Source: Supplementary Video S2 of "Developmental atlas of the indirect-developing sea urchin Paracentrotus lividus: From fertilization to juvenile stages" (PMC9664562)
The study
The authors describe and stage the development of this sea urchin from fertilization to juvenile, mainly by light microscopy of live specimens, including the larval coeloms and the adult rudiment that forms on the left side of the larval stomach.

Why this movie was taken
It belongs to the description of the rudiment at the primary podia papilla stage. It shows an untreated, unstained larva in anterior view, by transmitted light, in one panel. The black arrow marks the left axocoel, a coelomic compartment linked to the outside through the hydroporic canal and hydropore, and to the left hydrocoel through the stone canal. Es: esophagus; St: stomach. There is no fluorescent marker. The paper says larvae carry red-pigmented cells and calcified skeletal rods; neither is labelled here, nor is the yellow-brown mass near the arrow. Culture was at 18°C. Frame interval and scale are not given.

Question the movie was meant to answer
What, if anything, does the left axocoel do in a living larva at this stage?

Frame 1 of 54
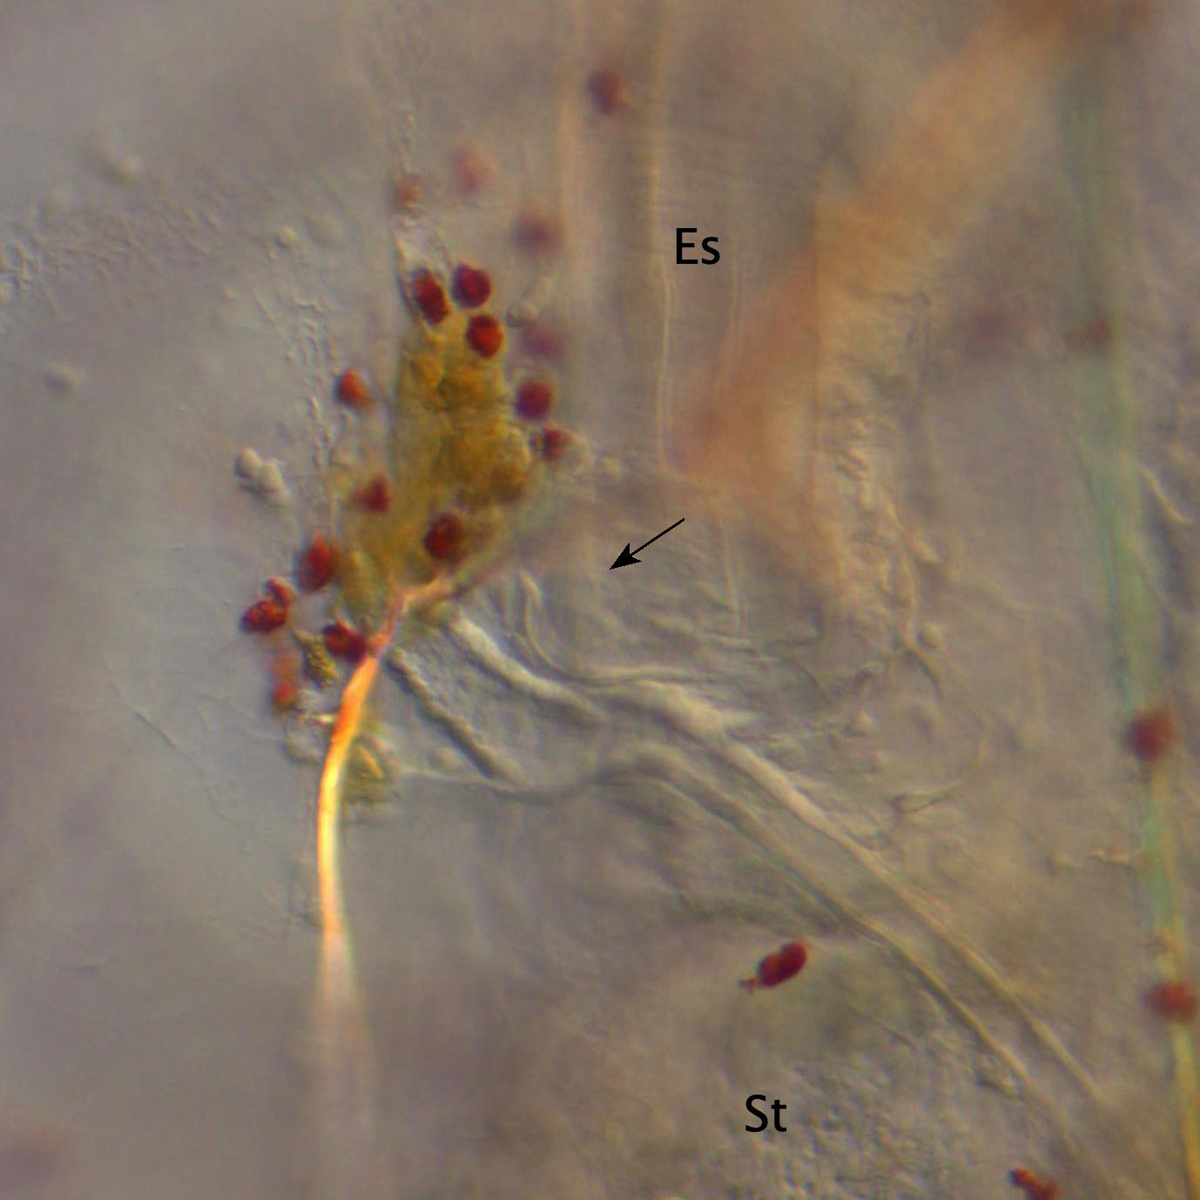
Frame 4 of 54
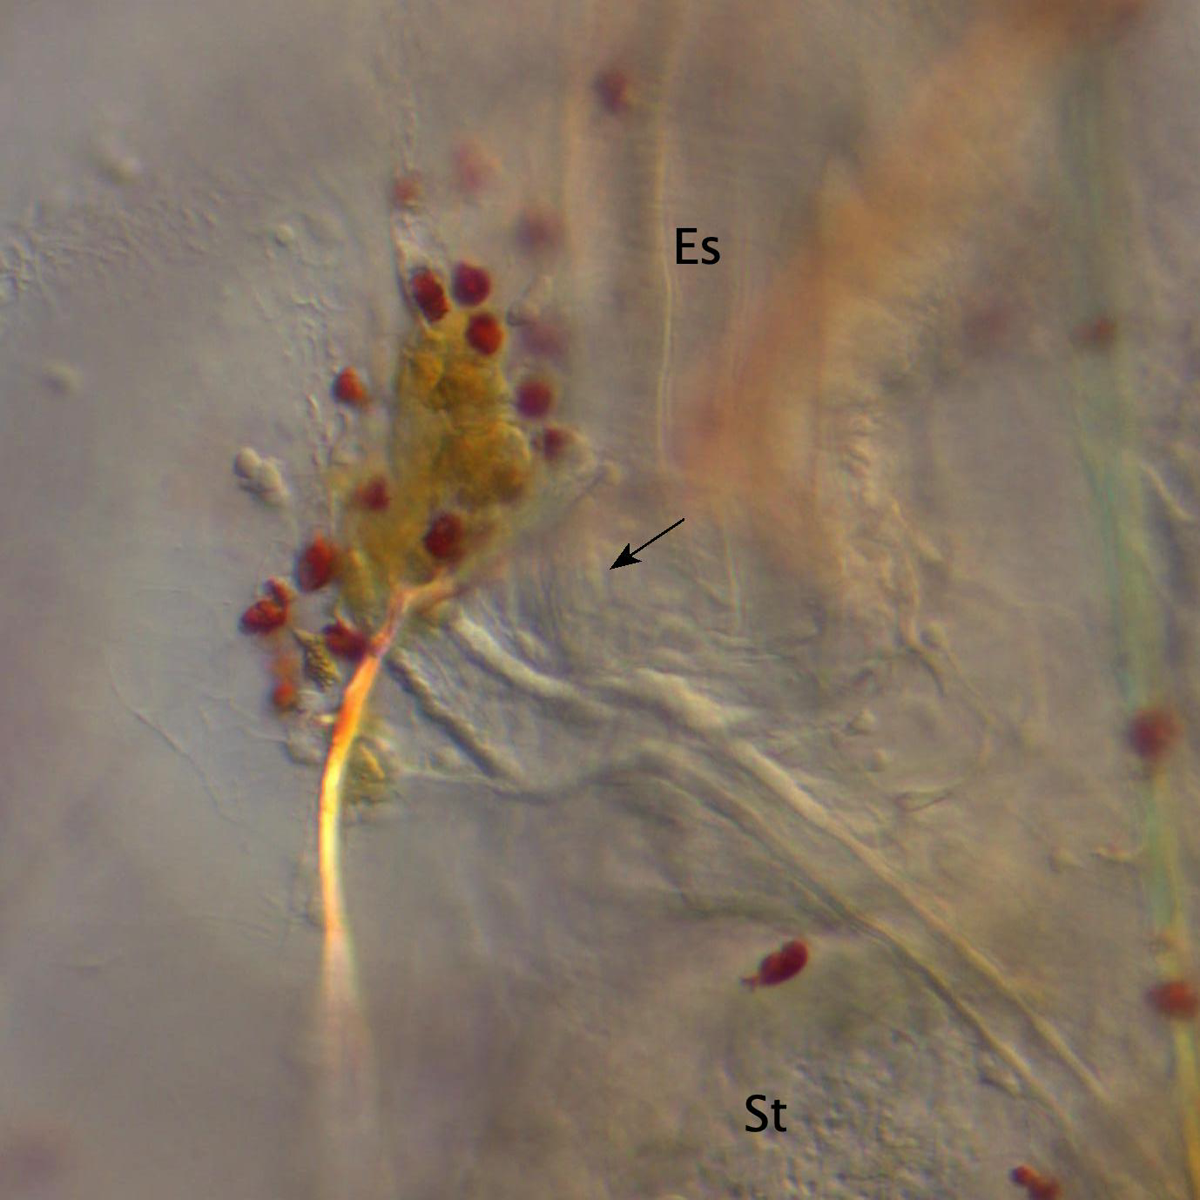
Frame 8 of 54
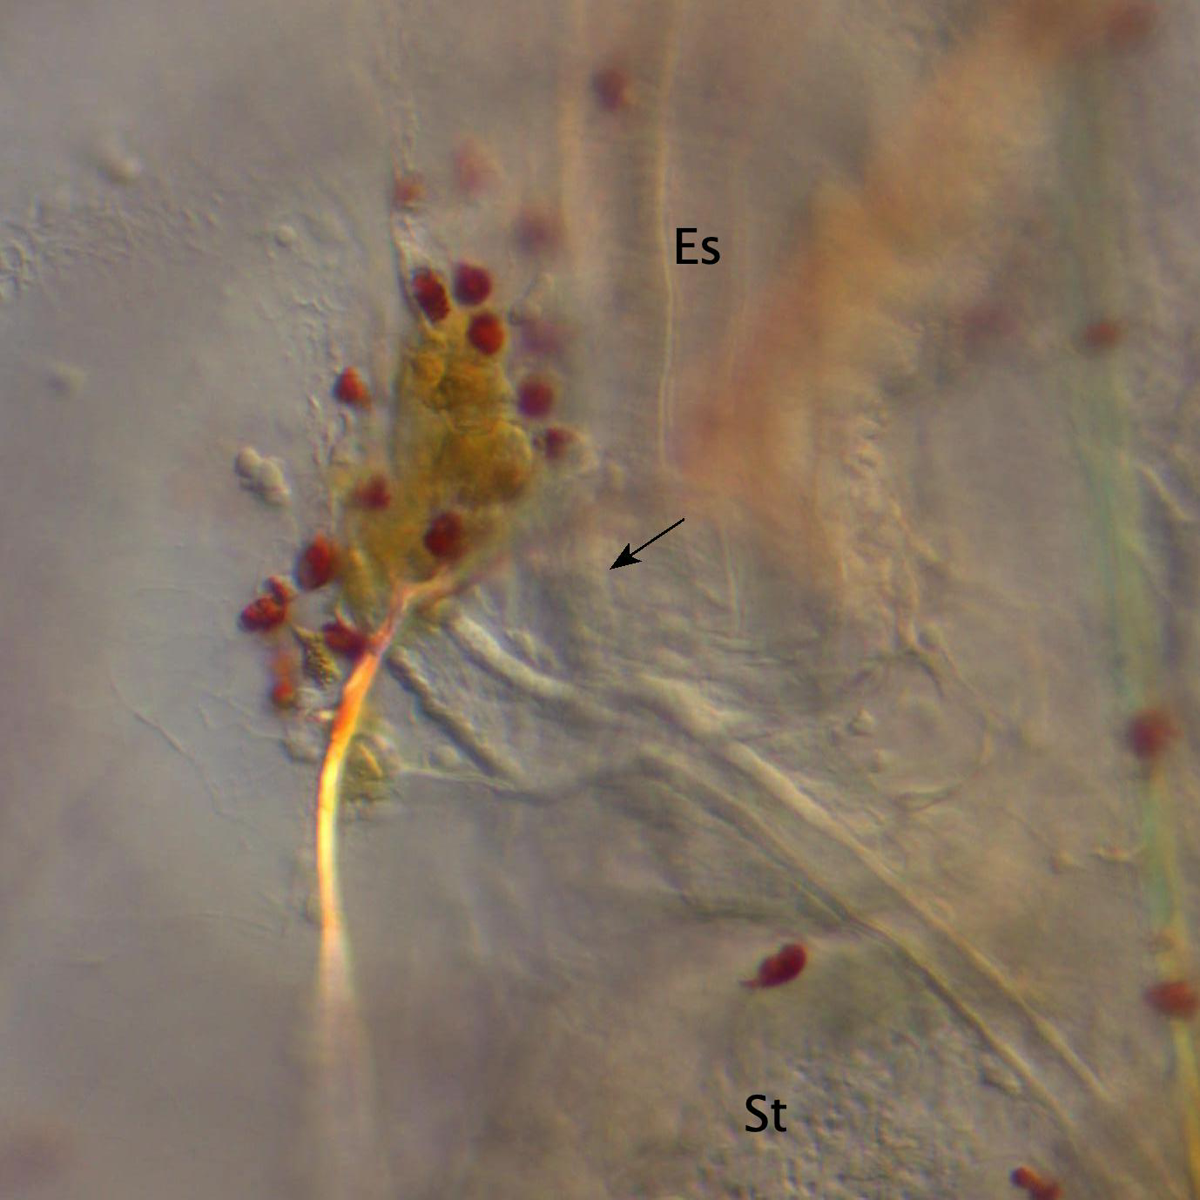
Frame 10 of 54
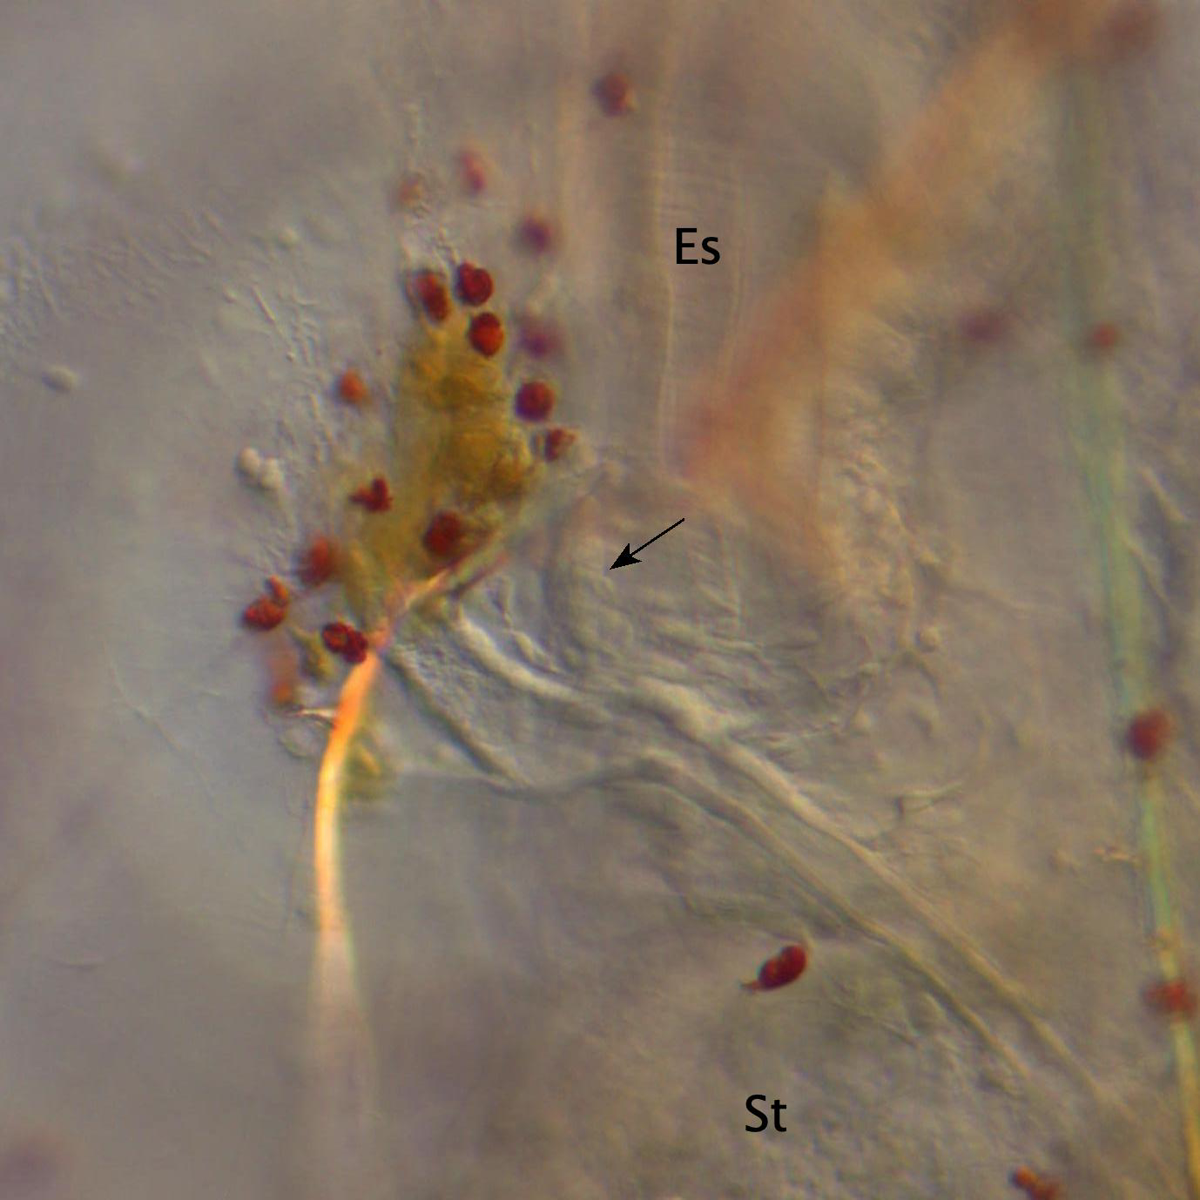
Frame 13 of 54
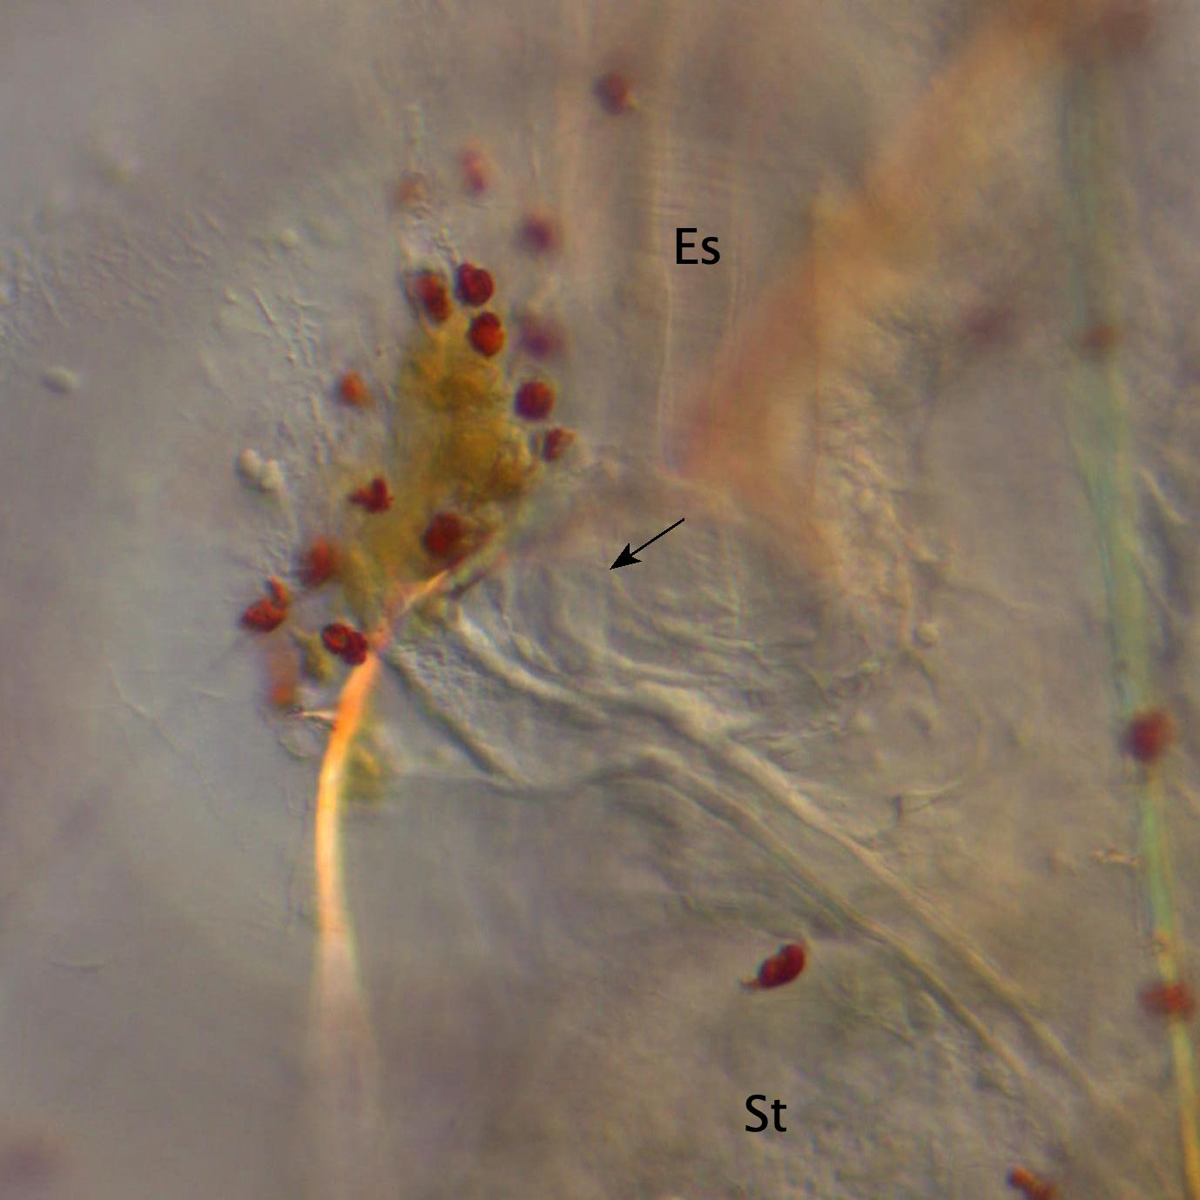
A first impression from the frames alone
The moving wall could belong to a neighbouring pulsatile vesicle pushing on the axocoel. Seen: each time the wall moves toward the arrow, the gap on the rod side widens, so one space grows as the other shrinks. One optical plane cannot show which side does the work. Established: echinoderm larvae and adults have a contractile vesicle (dorsal sac or madreporic vesicle) near the hydropore and axocoel. Inference: the axocoel could be squeezed or indented by such a vesicle, as in a heart-kidney arrangement, instead of contracting by itself. The notes attribute contraction to the axocoel's own wall and do not test this.

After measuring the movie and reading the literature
Which sac beats beside the axocoel is unresolved
In one live sea urchin larva, a thin wall beside the labelled water-pumping sac beats regularly (three full beats seen), but one flat view cannot show whether that sac or a neighbouring heart-like vesicle drives it.

The tests that would settle this, three-dimensional volumes and muscle staining, cannot be run on one optical plane. What follows is one larva.

The left axocoel connects the outside, through the hydroporic canal, to the young water vascular system. The source paper calls this movie 'Axocoel pumping' and says the axocoel pumps external water inward. The first reader asked whether a neighbouring pulsatile vesicle does the work.

The beat is solid. After drift correction, a thin wall near the arrow swings 50-57 px at three rows, while the bright band beside it moves under 5 px. It repeats every 15 frames in 3 of 3 complete cycles. The rhythm explains 64% of variance at the wall but 19-27% in esophagus, stomach and right-side patches. The rod-side gap widens in 4 of 4 outward strokes, partly of necessity because the rod side hardly moves.

The beat is lopsided: outward strokes take 8-9 frames, and the return to the rod 2-3. If the fast stroke is the contraction, the working side would be the rod side. Fast recoil or refilling would look the same. Folds in the gap stir about 3-4 frames before the return in 3 of 3 cycles, which also points to the rod side. Other measurements point the other way. An arrow-side landmark moves before the wall reaches the rod in 3 of 3 cycles (r=-0.90 at a 3-frame lead), though it tracked well at one row only. A patch beyond the band changes even earlier, and focus varies within each cycle, so the order of events may be partly optical. No closed second vesicle is seen.

The vesicle idea has good anatomical grounds. In adult sea urchins a closed, muscular dorsal sac, also named heart or madreporic vesicle, lies beside the axocoel-derived madreporic ampulla, and its head process pulsates (PMC2701938). A recent paper proposes that such contractions aid filtration (PMC12113024). The source figures viewed (10-14) label no muscle at the axocoel, but none was aimed there.

None of the four other movies opened shows this region. I give about 40% to the axocoel's own wall, 35% to a pulsatile vesicle, 15% to joint action and 10% to gut motion or artefact. Pumping is already reported, and a pulsatile vesicle at this site is known in adults, so at most this is a new case of a known kind. The beat is confirmed; its owner cannot be told.

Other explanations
1. A dorsal sac / pulsatile vesicle lies in the gap and does most of the work (about 35%). For: adult urchins have a closed, muscularised dorsal sac beside the axocoel-derived madreporic ampulla, with a pulsatile head process (PMC2701938); the fast stroke closes the rod-side space in 3 of 3 cycles; folds there move first. Against: no second closed outline; arrow-side landmark is not passive; no test of a vesicle in this larva.
2. Both linings act, or a contraction passes through the region (about 15%). For: order of patch beyond the band, folds, wall, repeated in 3 cycles. Against: focus change could produce it.
3. Passive motion from swallowing, sphincter or stomach (about 7%). For: gut muscle surrounds the esophagus; weak period-15 power elsewhere. Against: esophagus and stomach fits explain 27% and 19%, and the esophagus fits no better at 15 than at 16-18 frames, against 64% at the wall.
4. Drift, focus or display artefact (about 3%). Against: registered, localised, same period at three rows.
Axocoel cilia alone are unlikely to make a slow 57-px wall excursion (inference).

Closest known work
PMC2701938 (opened), nearest: sea urchin axial complex. Same: closed muscularised dorsal sac (synonyms heart, pericardium, madreporic vesicle) from the right larval axocoel, beside the madreporic ampulla; pulsatile head process; cites a 1931 paper on development and function of the heart and pericardium in echinoderms (seen as a reference only). Differs: adult anatomy; no live larval recording. Left as new: only the live beat shape in a larva, with the responsible sac unidentified.
PMC12113024 (opened): places a contractile vessel in the pericardial coelom or dorsal sac and proposes it helps drive filtration; likens the larval left coelom to a simple nephridium. Differs: contractions discussed for adults.
PMC4810744 (opened): urchin coelom development; passages returned did not mention a dorsal sac or pulsation.
PMC10114407 (not opened; abstract opening): hemichordate larva with a pericardial sac and muscles.
Classical reports of a pulsating madreporic vesicle in plutei are recalled only, not read.

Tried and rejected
First edge tracker locked on a static fold; replaced by a wider-step tracker, itself unreliable at y=632 and for the right-hand static control, which sat on its search limit in two rows. Dense optical flow gave blocky outliers and was not used. A period-15 map showed no closed vesicle outline, but it was not shown that it could detect one. The patch beyond the band, meant as a control for the folds, also moved. Video 3 showed no clear 15-frame rhythm in ring canal or podium; its frame interval may differ, so this neither supports nor refutes. Nine literature searches found no live larval test separating axocoel from dorsal sac. I lowered the vesicle reading from an earlier 45% because the missing outline and the early arrow-side motion count against it.

